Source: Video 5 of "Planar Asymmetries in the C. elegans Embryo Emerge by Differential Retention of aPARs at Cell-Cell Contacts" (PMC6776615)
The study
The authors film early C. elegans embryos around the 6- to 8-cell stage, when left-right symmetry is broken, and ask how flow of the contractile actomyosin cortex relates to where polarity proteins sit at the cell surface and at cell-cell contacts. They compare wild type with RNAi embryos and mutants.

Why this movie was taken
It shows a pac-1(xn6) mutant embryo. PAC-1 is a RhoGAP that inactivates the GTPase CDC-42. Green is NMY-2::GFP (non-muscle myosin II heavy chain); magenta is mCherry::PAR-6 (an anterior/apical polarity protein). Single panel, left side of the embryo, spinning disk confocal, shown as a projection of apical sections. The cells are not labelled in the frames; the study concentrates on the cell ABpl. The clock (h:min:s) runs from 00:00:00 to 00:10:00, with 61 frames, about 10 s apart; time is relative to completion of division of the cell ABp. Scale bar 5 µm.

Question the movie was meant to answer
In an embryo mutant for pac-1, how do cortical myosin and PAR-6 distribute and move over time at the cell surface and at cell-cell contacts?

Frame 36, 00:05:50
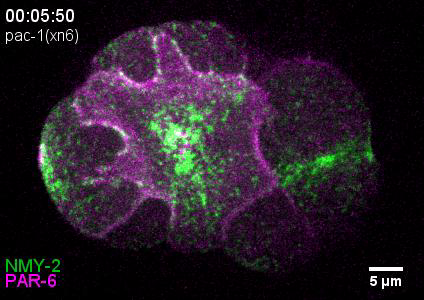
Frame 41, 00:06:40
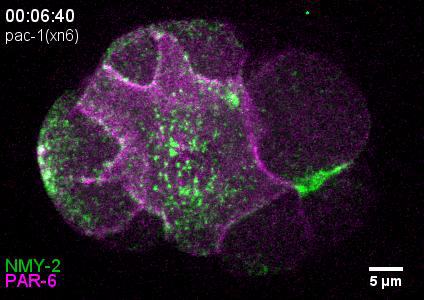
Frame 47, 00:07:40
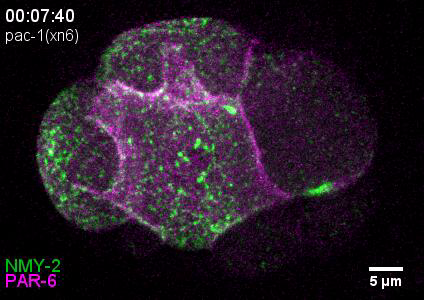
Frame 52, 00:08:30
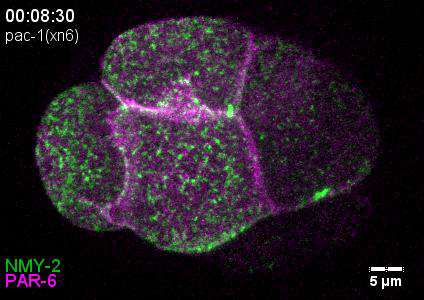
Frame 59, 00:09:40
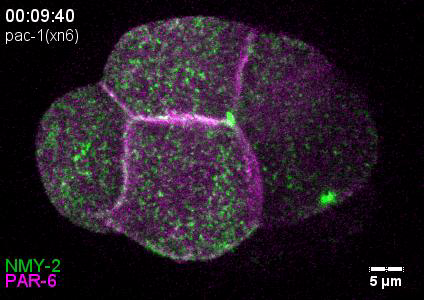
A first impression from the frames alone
ABpl's corner tracks into the C-P3 cleavage groove, repeating its earlier entry between MS and E. Seen: ABpl first extends a myosin-poor finger into the EMS groove (2:30-3:40). Later its posterior-ventral corner draws to a point that meets the anterior end of P2's NMY-2 band (6:10-7:20) and shifts posteriorly with it. The corner loses contact with the shrinking band after about 7:20 and retracts into a rounded shoulder by 9:40. Established: wild-type ABpl extends into the EMS groove. Inference: ABpl may respond to any neighbour's cleavage furrow, either by passively filling the space or through adhesion to the ingressing membrane. The second event would then be a transient, failed version of the first.

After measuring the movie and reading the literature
A cell corner briefly follows its neighbour's furrow
When a neighbouring cell pinches in two in the early worm embryo, the corner of the cell ABpl is drawn a few micrometres along with the closing furrow and then pulls back; the source paper had already named and plotted this shallow, temporary wedging in normal and mutant embryos.

The cause of this motion cannot be tested here: no movie blocks P2's division, shows actin or measures force. What follows is mainly what was seen.

In this one pac-1 embryo, ABpl's posterior-ventral corner really does move with the furrow of its dividing neighbour, P2. The corner is not new; it is the point where ABpl, P2 and E (earlier EMS) already meet. It is nearly still from 5:00 to 5:40. Once P2's myosin band has formed it travels 3.5 µm posteriorly by 7:10. An automatic check places it within 0.8 µm of the band end in frames 40-46, then clearly apart; before frame 40 the check is weaker or fails. The band end goes on posteriorly while the corner retreats anteriorly and ventrally. The rest of the ABpl-P2/C contact and the embryo outline hardly move during the advance, so drift does not explain it.

In other movies, one embryo each, the corner meets the P2 furrow in 3 of 4, and extends then releases in 2 of 4: wild type, by about 4.3 µm, and cdc-42 RNAi, deeper and by eye only. In gsk-3 RNAi the band touches the corner but hardly draws it out, which counts against contact alone as the cause. The ect-2 RNAi movie is unclear.

The best reading is a shallow, temporary intercalation of ABpl into the P2 furrow. That the ingressing furrow and the rounding of C draw the corner in is inference, about even odds.

The reader's idea of a failed repeat of ABpl's entry into the EMS furrow is not supported: that was a rounded lobe still lengthening after EMS's band had left the surface, and the brief P2 event is the wild-type form. 'Any neighbour's furrow' is too broad; two furrows were seen, and the paper says E does not enter the MS furrow.

The finding is in the source paper. Fig. 7G plots ABpl's intercalation length during P2 division, n = 8, including pac-1 with a peak near 5 µm at 360-400 s and a fall to about 0.5 µm by 560 s, and the text calls pac-1 not significantly different. The nearest other paper opened, PMC8484649, concerns ABpl's adhesion at the EMS groove. What is left is corner-to-band tracking in two embryos. My thought that release comes at a set ring length fails: about 5 µm in pac-1, about 10 µm in wild type.

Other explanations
1. Failed repeat of the EMS entry (first reader). For: both place a myosin-poor, PAR-6-positive part of ABpl beside a furrow. Against: the EMS finger is a rounded lobe that lengthens after the EMS band has left the surface (frames 17-22), while the P2 event is an existing corner beside a live band; the shallow course is also the wild-type form. About 0.1.
2. ABpl responds to any neighbour's furrow. For: entries at EMS and P2; AB-derived cells enter the MS furrow (Fig. S7). Against: the paper says E does not enter the MS furrow; gsk-3 shows contact without entry. Only two furrows were seen here. About 0.15.
3. Active ABpl lamellipodium. For: the paper's Methods use that word; PMC8484649 describes one at the EMS groove. Against: no widening lobe here, and retreat begins while the ring still exists. About 0.3 as a contributor.
4. Drift or rotation only. Against: centroid and contact stable. About 0.03.
5. Focus or projection. Cannot be excluded for the late rounding; unlikely for the main motion given the paper's curve. About 0.05.

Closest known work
PMC6776615 (source, opened): same cell, furrow, genotype and rise-and-fall, plotted with n = 8. Left as new: only the corner-to-band tracking, from two embryos. PMC8484649 (opened, passages): ABpl's lamellipodium at the EMS cytokinesis groove preferentially adheres to MS by HMR-1/E-cadherin; same cell, other furrow, adhesion mechanism; no P2-furrow entry in the passages read. PMC6983721 (opened, passages): asymmetric furrows in early C. elegans, with AB's furrow pushing the midzone against EMS; not ABpl at P2. Pohl and Bao 2010 and the Drosophila, chick and Xenopus studies are known here only as cited in the source; not opened.

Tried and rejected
A release at a set ring length was proposed and dropped: about 5 µm in pac-1 against about 10 µm in wild type. The automatic PAR-6 corner works in the pac-1 movie from about frame 40 but fails earlier, and its lowest threshold leaks in both movies. Corner tracking in cdc-42 RNAi was not possible because PAR-6 at contacts is too faint, so it was judged by eye. The higher myosin threshold breaks the band in frames 38-39. Searches for furrow entry by neighbours in C. elegans gave only the papers named.

